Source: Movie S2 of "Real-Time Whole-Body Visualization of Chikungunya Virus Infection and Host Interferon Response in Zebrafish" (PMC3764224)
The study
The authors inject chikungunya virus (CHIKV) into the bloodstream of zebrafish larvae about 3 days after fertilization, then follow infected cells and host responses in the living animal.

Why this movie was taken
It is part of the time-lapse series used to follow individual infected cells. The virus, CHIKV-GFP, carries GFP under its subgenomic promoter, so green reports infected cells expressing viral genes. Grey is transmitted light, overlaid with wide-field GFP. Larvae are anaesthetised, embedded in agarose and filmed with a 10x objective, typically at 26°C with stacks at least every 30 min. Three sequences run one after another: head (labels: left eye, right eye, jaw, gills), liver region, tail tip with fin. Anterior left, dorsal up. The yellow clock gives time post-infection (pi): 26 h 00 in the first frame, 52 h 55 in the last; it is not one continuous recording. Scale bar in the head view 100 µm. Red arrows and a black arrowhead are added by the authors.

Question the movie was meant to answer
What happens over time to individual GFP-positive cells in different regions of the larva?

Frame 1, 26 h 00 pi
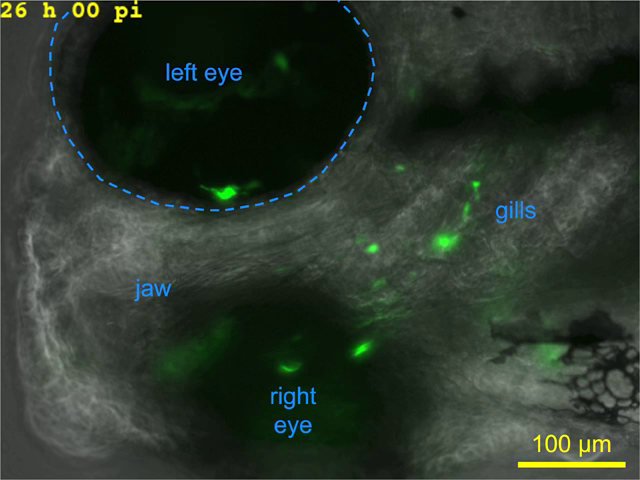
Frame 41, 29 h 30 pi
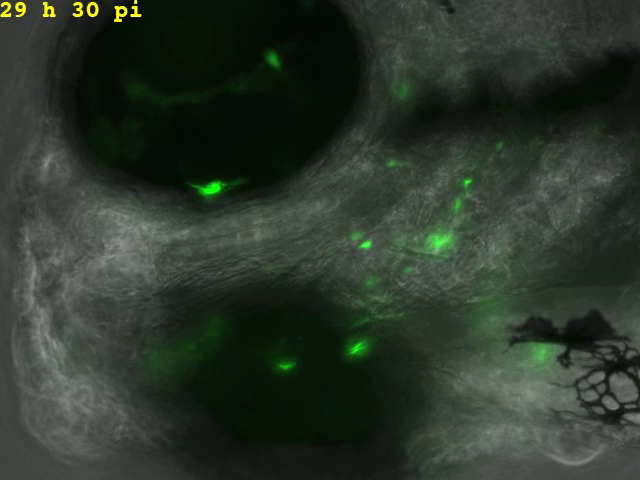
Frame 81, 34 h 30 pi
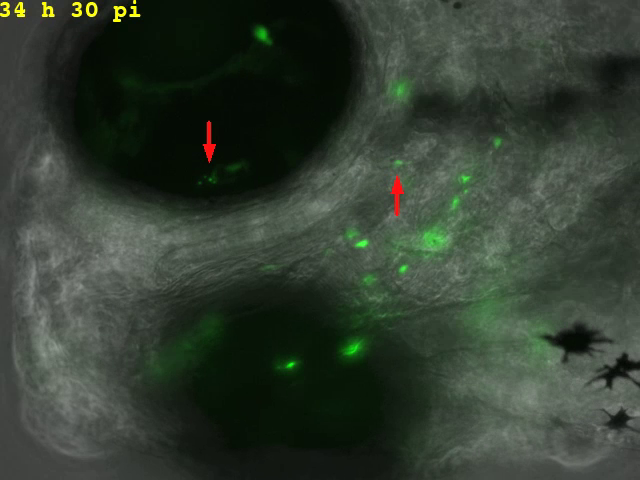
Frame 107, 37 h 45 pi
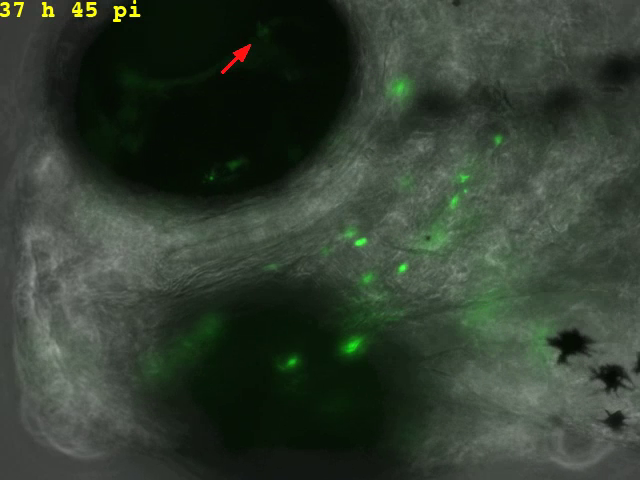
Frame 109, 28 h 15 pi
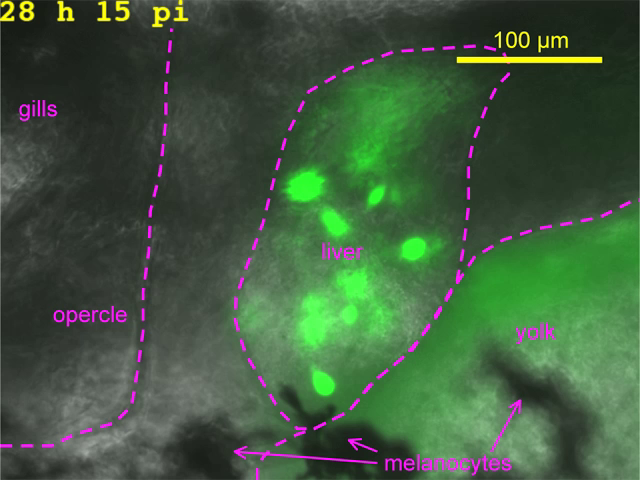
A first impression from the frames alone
One infected gill-region cell or sheet broadens and then empties around a dark pit, instead of contracting. Seen: the patch starts as a compact bright body with a halo at 26 h. It becomes wider and mottled with small dark points by 33 h 30 to 34 h 30. By 35 h 45 it is a thin, dim sheet ending near a crease, with one sharp dark spot a few micrometres wide that stays in place to 37 h 45. Nearby gill cells keep their GFP. The notes call this perhaps a death or loss of focus and do not mention the pit. Most followed deaths go through shrinking or beading, so this may be a second route. Inference: a flat surface epithelial cell may vacuolate or rupture at its outer face, or several overlapping cells may lose GFP together. A focus shift would not easily produce a sharp persistent pit, although pigment, debris or a normal pore could.

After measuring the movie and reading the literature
One infected gill-region cell dims, then abruptly vanishes
In one zebrafish larva infected with chikungunya virus, one glowing patch near the gills, probably one cell, dimmed and widened slightly while a tiny dark spot formed at its centre, then lost its remaining glow within about 15 minutes without visibly shrinking or breaking up.

The limits come first: no marker shows membrane rupture, cell identity or depth, so how this patch disappeared is untested, and it is one patch in one larva.

We asked whether an unmarked GFP-positive patch at the ventral end of the gill row is lost differently from the deaths the authors mark. It is, in part. The patch is two things: a bright core, and a dim sheet running along the crease and up the gill. The sheet was already visible before the collapse, so it is not simply the emptied core. Most of the apparent broadening is the sheet being uncovered; the core itself goes only from about 13 to 17.5 µm, unevenly, while its peak falls about threefold. Early values are limited by clipping.

The final loss is abrupt. Integrated GFP falls from 41k to 22k in one step of about 15 min near 35 h 30 and does not return. The lost signal is one round patch. That same image is disturbed in bright field, but texture recovers by the next one and neighbouring gill cells stay steady, so focus does not explain it.

A dark spot about 3.7 µm wide appears at the centre around 2 h before the loss and deepens. Other spots this round in the head field fall on drawn arrows or in the pigmented area. Spots injected into earlier frames were usually detectable at the centre, poorly two pixels away. It may be a pit, a corpse, a pore, pigment or debris.

We then checked nine arrowed deaths in the movie. Five contract, one of them fragmenting afterwards, and four fragment or split (36 and first-stage sheets); 0 of 9 fade as one widening, unfragmented patch. Two facts count against a separate route. Liver cells also widen as they fragment, and an arrowed eye cell also falls to 36% in one step. The spot was testable at one other head death and was absent.

The paper describes infected-cell death as blebbing and fragmentation and none of the material viewed shows this event. The nearest opened study reports zebrafish periderm cells shrinking, swelling, extruding and lysing within 5-20 min, so a condensed stage could fall between images here. The other two movies do not repeat it and test it poorly. We class it as a new case of a known kind: sudden loss of an infected cell, with an unexplained dark spot.

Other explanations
The first three are alternatives for the GFP loss; the next two concern only the spot.
1. Focus change as cause of the step: about 5%. Against: texture recovers, neighbours steady, GFP does not return. For: the frame of the loss is itself disturbed, and another gill cell brightened 1.3k to 8.9k over the sequence, so slow focal drift could shape the early trend.
2. Ordinary apoptosis or extrusion with its condensed stage missed: about 45% (within the 75% above). For: periderm extrusion and lysis takes 5-20 min. Against: 2 h of dimming and widening, and no fragments seen afterwards.
3. Several overlapping cells losing GFP together: about 15%. For: an overlapping sheet exists. Against: the lost part is one compact round patch.
4. Spot is pigment or debris that arrived or came into focus: about 35%. For: very dark, persists over 2 h, drifts a few µm; similar scores occur only in pigment. Against: it arises inside the core and deepens steadily.
5. Spot is a normal pore (ionocyte, mucous cell, neuromast): about 15%. No marker; late appearance argues against, but the injection test is weak 2 px off centre.
6. Bleaching or display scaling: under 3%; neighbours stay steady.

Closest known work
Nearest opened: PMC10328535 (selected passages). Zebrafish larval periderm cells with induced ASC specks begin to shrink within 30 s, bleb, swell, are extruded, round up and lyse, mostly within 5-10 min and up to 20 min, while neighbours close the gap; basal cells fragment. Same: larval skin, loss within minutes. Differs: optogenetic trigger, no virus, shrinkage first; no 2 h dimming and no lasting dark spot in the passages read.
PMC3764224 (source, opened): infected-cell death in this movie, described as apoptotic.
PMC5536907 (opened, keyword passages): SINV/CHIKV in larvae; no comparable death found in them.
Seen only as search results, not opened: PMC5665469, PMC11852777, PMC3033377, PMC13478634.
Left as new: one unmarked example of dimming plus a prior dark spot, mechanism unknown.

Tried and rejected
Focus jump at frame 89 as cause (rejected). Broadening into an emptied sheet (mostly rejected: separate sheet). Pit as a result of emptying (rejected: it appears first). Widening or one-step loss as distinguishing features (rejected: both occur in ordinary deaths). Spot as a general sign of death (not supported: absent at the one testable other death). The blob-wide step screen and S1 screen were confounded by arrows and track jumps. First eye-cell crop missed the drifting cell; redone. The first version of this report named a PMC record that no search had returned; it has been removed.

